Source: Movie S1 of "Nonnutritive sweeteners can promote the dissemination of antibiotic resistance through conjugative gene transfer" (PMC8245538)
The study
The authors ask whether four nonnutritive sweeteners (saccharine, sucralose, aspartame, acesulfame potassium) affect the transfer of antibiotic resistance plasmids between bacteria by conjugation. They use mating assays in liquid and single-cell imaging in a microfluidic chamber.

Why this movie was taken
It is the control, with no sweetener added. Donor Pseudomonas alloputida (dsRed, red; carrying a gfp-labelled RP4 plasmid, and lacIq) were mixed 1:1 with wild-type P. alloputida recipients (no fluorescence) and loaded into the chamber in PBS with 100 µM IPTG. The gfp gene is on the plasmid; a cell with green but no red fluorescence is read as a recipient that has acquired the plasmid. Single panel: merge of phase contrast (grey), red and green channels. A clock is printed in minutes, from 0 to 90 min in the frames seen; the frame interval is not stated. Temperature is given as 30 °C in the movie legend but 25 °C in the methods. Scale bar length is not known for this file.

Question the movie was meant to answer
Without sweetener, does the plasmid move from donor to recipient cells, and if so when and where?

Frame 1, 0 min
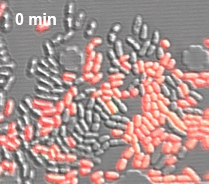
This is a crowded monolayer of two *Pseudomonas alloputida* populations that differ in what they carry. Donors make dsRed and hold the gfp-labelled RP4 plasmid, while recipients have neither and show only by phase contrast. From other work, RP4 builds a type IV secretion channel and short pili. Once a donor touches a neighbour, a relaxase nicks the plasmid and one strand is passed across, and both cells then restore the double strand. The donor's LacIq normally holds gfp down, though 100 µM IPTG should partly relieve that. A recipient lacks this repressor, so new plasmid should show as GFP without dsRed, after a delay for expression and fluorophore maturation. PBS offers little to grow on, so new GFP cells would more likely reflect transfer than division.

At the start, donors form dense patches that interlock with recipient clusters, giving many donor–recipient contacts where mating could occur. Several donors, including one elongated cell in the large donor patch, carry GFP along with dsRed, probably from incomplete repression. One strongly GFP-positive donor lies against recipients. Apart from a very faint GFP trace among recipients in a mixed cluster, too weak to call, no recipient clearly expresses the plasmid yet.

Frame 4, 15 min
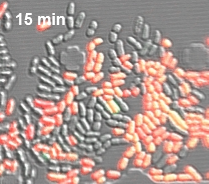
The donors seem to be making more GFP from the plasmid they already carry, most likely because IPTG is relieving LacIq repression, though the evidence is thinner than it looks. Between 0 and 10 min GFP rises by about a third in many donors at once while dsRed stays nearly constant, which fits induction better than transfer; focus differences could contribute. The further step to 15 min cannot be credited to the cells, because that frame repeats the 5 min phase and dsRed images with GFP lifted almost evenly, about 1.5-fold. Differences between donors are firmer: the elongated cell and the brightest donor lead, and several in the smaller clusters lag, perhaps through repressor level or metabolic state.

The trace I called too weak at the start recurs at 5 and 10 min, always without dsRed, in a recipient pressed against a short chain of donors. This is a probable first transconjugant. Because GFP needs time to be made and mature, its plasmid probably arrived before the clock started. Fainter GFP beside a lone donor nearby remains uncertain, and the rim around the brightest donor may be its own spill-over. Cells barely move and none clearly divides through 10 min, so contacts persist.

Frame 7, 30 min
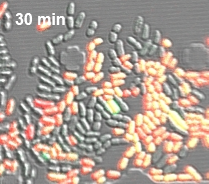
The cells give no independent news over this interval. The 20, 25 and 30 min frames repeat the 0, 10 and 5 min phase and dsRed images, with GFP lifted two- to nearly threefold and almost evenly across donors. Brighter display would do exactly this, whereas induction would more likely differ from donor to donor. Continued relief of LacIq repression by IPTG remains plausible, but it is not shown here, and neither are lasting contacts or absence of division.

The recipient I called a probable first transconjugant brightens by about the same factor as the donors. Its gain therefore neither proves that gfp is building up without LacIq nor rules out spill-over, although its lack of dsRed still favours transfer.

The lift does reveal fainter GFP. At 25 min two more recipients carry it without dsRed: one beside the lone donor, the other between that donor and the short chain. Both are weaker at 30 min, when the earlier 5 min view returns, yet remain above other recipients. They are candidates, and since the 25 min view comes from 10 min, their GFP was probably present by then.

A few donors still show almost only dsRed; stronger repression, low activity or plasmid loss could explain them. Many recipients touching donors remain without clear GFP, so contact alone has not produced detectable transfer.

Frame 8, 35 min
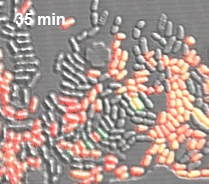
Plasmid expression now seems to extend to more recipients in the same mixed cluster. In a fresh view of the cells, the recipient beside the lone donor carries clear GFP without dsRed, making it a probable second transconjugant. A third recipient, between that donor and the short donor chain, has also become distinctly GFP-positive, though it still needs to persist. Both touch or nearly touch donors, as conjugation requires. Their traces were visible at 25 min, and transfer, expression and GFP maturation take time, so their plasmids probably arrived well before now.

The first probable transconjugant has dimmed, and most donors show less GFP relative to dsRed. Stable GFP is unlikely to vanish this fast in so many cells. Loss of the even GFP lift in the preceding frames, with a focus change as the view shifted, is likelier than renewed repression or plasmid loss. The second and third recipients roughly doubled against that trend, which strengthens the case for them.

Most neighbourhoods remain intact, with no clear division. A short row of donors at one edge of the large patch has re-packed, however, one of them now lying crosswise, so a few contacts are being remade.

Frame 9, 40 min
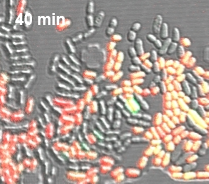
The donors are again showing more GFP relative to dsRed, so their dip at 35 min was probably a focus or exposure effect and not renewed repression or plasmid loss. The rebound runs through the large patch at once and is strongest in the elongated cell and the brightest donor, whose rim widens with it, as spill-over would. Part of this five-minute jump is therefore recovered signal, on top of any continuing induction. Donors in the clusters farthest from that patch stay dominated by dsRed. Weaker induction could explain this, though uneven focus across the chamber may contribute.

All three GFP-positive recipients remain in place without dsRed. The third has now persisted, so I count it as probable. The second and third look dimmer and the first slightly clearer, which is within the flicker between frames. Recipients wedged into the large donor patch still lack clear GFP despite abundant contact, so strong plasmid expression in donors has not meant detectable transfer there.

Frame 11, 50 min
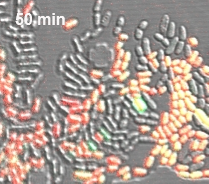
The second and third probable transconjugants now show stronger plasmid expression, as expected if RP4 has settled in cells without LacIq. Both remain free of dsRed, and the third, between the lone donor and the short donor chain, is now the brightest of the three. They changed little until 45 min, then brightened within five minutes as the view shifted, as they also did at 35 min. Part of the jump may therefore be focus, with real GFP build-up underneath. The first stays faint, perhaps from later focus loss or lower expression.

In the distant donor clusters I described as dominated by dsRed, several donors now show more GFP, suggesting late induction, although focus could contribute here too. A weak GFP signal has appeared among recipients bordering one of these clusters; it is only a candidate until it persists. Recipients wedged into the large donor patch still show no clear GFP. Cells keep their neighbours and none clearly divides, so the GFP-positive recipients are not spreading by growth.

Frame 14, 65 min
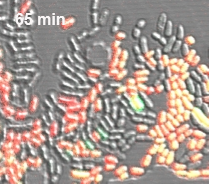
Transfer shows no detectable advance over these 15 minutes. The three probable transconjugants stay in their mixed cluster, still GFP-positive and without dsRed, so the plasmid has probably established in all three. The second and third, beside the lone donor, hold the brighter signal, while the first remains faint against its donor chain. None clearly gains GFP overall, and no additional recipient has lit up convincingly.

The weak recipient signal bordering the distant donor cluster, a candidate at 50 min, is fainter at 55 min and gone by 60 min as the view shifts. Loss of focus could hide so weak a signal, so this cell stays unresolved. A faint tint in a recipient beside the large donor patch is too weak to call.

Donor GFP in the large patch rises slightly to 55 min and is back near its 50 min level by 65 min, a change of under a tenth. Induction there may be levelling off, though focus changes could produce swings of this size. The brightest donor keeps strong GFP regardless. Cells keep their neighbours and none clearly divides, so many donor–recipient contacts have persisted without visible plasmid expression. Transfer may be rare, or recent transfers may not yet show GFP.

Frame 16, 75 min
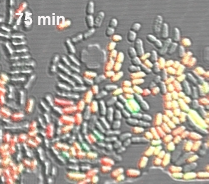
The plasmid still seems confined to the same three recipients, with no convincing new transfer. All three keep GFP without dsRed beside their donors. The first, faint since 50 min, is clearer again, so its dimness probably came from focus and not from plasmid loss.

Donors look richer in GFP relative to dsRed across the large patch and its outlying chains, but the cause lies in dsRed. Its signal is about a fifth lower in all donor groups at 75 min, while GFP is only slightly above its 65 min level. The 70 min frame repeats the 35 min phase and dsRed images with GFP lifted, so 65 min is the fairer comparison. So even a drop fits a weaker dsRed exposure better than protein loss or new induction. More telling are the differences between neighbours: a small, rounded donor near the large patch stays almost purely dsRed beside GFP-rich donors in the same focus, as do a few donors in the mixed clusters. That favours real variation, perhaps stronger repression, low activity or plasmid loss.

A GFP-rich edge on one cell in the large patch is probably a donor's own signal, exposed as dsRed weakens. Recipients wedged there remain without clear GFP, and none clearly divides.

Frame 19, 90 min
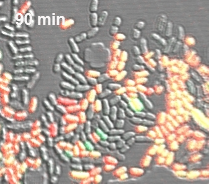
The three probable transconjugants still express the plasmid without dsRed at 90 min, which strengthens the case that RP4 has established in them. In the second and third, GFP now fills the cell body more strongly, mostly after 80 min, rising by roughly half and two-fifths. Donor GFP rises less over the same ten minutes, by under a tenth in the large patch and about a quarter in the mixed clusters. A general GFP gain therefore cannot explain all of it. Sharper local focus probably contributes, on top of continued GFP build-up without LacIq. The first remains dimmer against its donor chain.

The donors look more dsRed-rich than at 75 min because their dsRed signal has returned to its earlier level, not because GFP or the plasmid was lost. The large patch also blurs as focus changes. The GFP-rich edge in that patch has gone, so it gives no evidence of transfer.

A faint GFP tint in a recipient beside the large patch, and a trace in a cell entering at the chamber view's edge, remain candidates only. Without sweetener, transfer so far looks real but sparse: three recipients in one mixed cluster, all beside donors, with no visible spread by division.

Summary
Donor *P. alloputida* carry dsRed and gfp-labelled RP4. From other work, RP4 uses short mating pili [PMC13434634] and passes one DNA strand to a touching neighbour. A recipient lacks LacIq, so it can express gfp without dsRed. At 0 min donors and recipients formed interlocking clusters, and a few donors already showed GFP. Donor GFP rose by about a third to 10 min, was roughly double its 10 min level by 40 min, and nearly levelled off by about 55 min, consistent with IPTG relieving repression. The smooth ramp from 15 to 30 min is not independent evidence: those frames repeat the 0–10 min images with GFP lifted evenly, as 70 min repeats 35 min.

A recipient against a short donor chain carried a GFP trace from the start. Two more near a lone donor in the same cluster showed traces early and clear GFP by 35–40 min. All three stayed free of dsRed and in place to the end at 120 min. The second and third more than doubled or roughly doubled their signal after 40 min while donors of the large patch gained little. A fourth recipient, hemmed in by a distant donor cluster, showed a passing weak signal at 50 and 105 min and became clearly GFP-positive at 115 and 120 min. Most cells kept their neighbours, apart from some re-packing at one edge of the large patch, and none clearly divided. These positives therefore probably arose by separate plasmid arrivals, not by growth. Most other recipients touching donors stayed dark.

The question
Partly answered. Without sweetener, four recipients probably acquired the plasmid by 120 min, all beside donors: three in one mixed cluster and one in a distant cluster. The frames at 0, 10, 40, 90 and 120 min show it best. "Where" is therefore fairly clear, "when" is not. RP4 genes can be transcribed in new *P. putida* hosts within 10 min of mating [PMC7314908], but GFP synthesis and maturation add delay; the first transfer may predate the movie. The fourth cell's intermittent signal shows that focus can hide weak GFP, so its appearance at 115 min need not mark its transfer. DNA passage itself is not visible, repeated frames leave the first half hour poorly timed, and a few faint candidates remain unresolved. One field cannot give a transfer rate or a sweetener comparison.

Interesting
1. Three of the four probable transconjugants lie within a few cells of each other, while recipients wedged into the large GFP-rich donor patch stay dark. A few transfer-competent donors might serve this cluster, an early transconjugant might pass the plasmid on, or it may be chance. Low confidence with four events; map many fields against randomised contacts, with a reporter for RP4 transfer genes.

2. Donors differ strongly: one is very GFP-bright from the start, while others stay nearly pure dsRed beside GFP-rich neighbours. Confident in the variation, not its cause: LacIq level, plasmid copy number, plasmid loss or low activity. Test by labelling plasmid DNA, tagging LacI and varying IPTG.

3. Recipients in PBS apparently build up GFP from a new plasmid without visible division, so stored reserves may support establishment. The second and third gained on the large patch's donors between 40 and 120 min, as expected without LacIq, though focus also changed. Moderate confidence in the build-up, low in the explanation; compare fed, starved and translation-blocked cells at fixed exposure, tracking plasmid DNA directly.

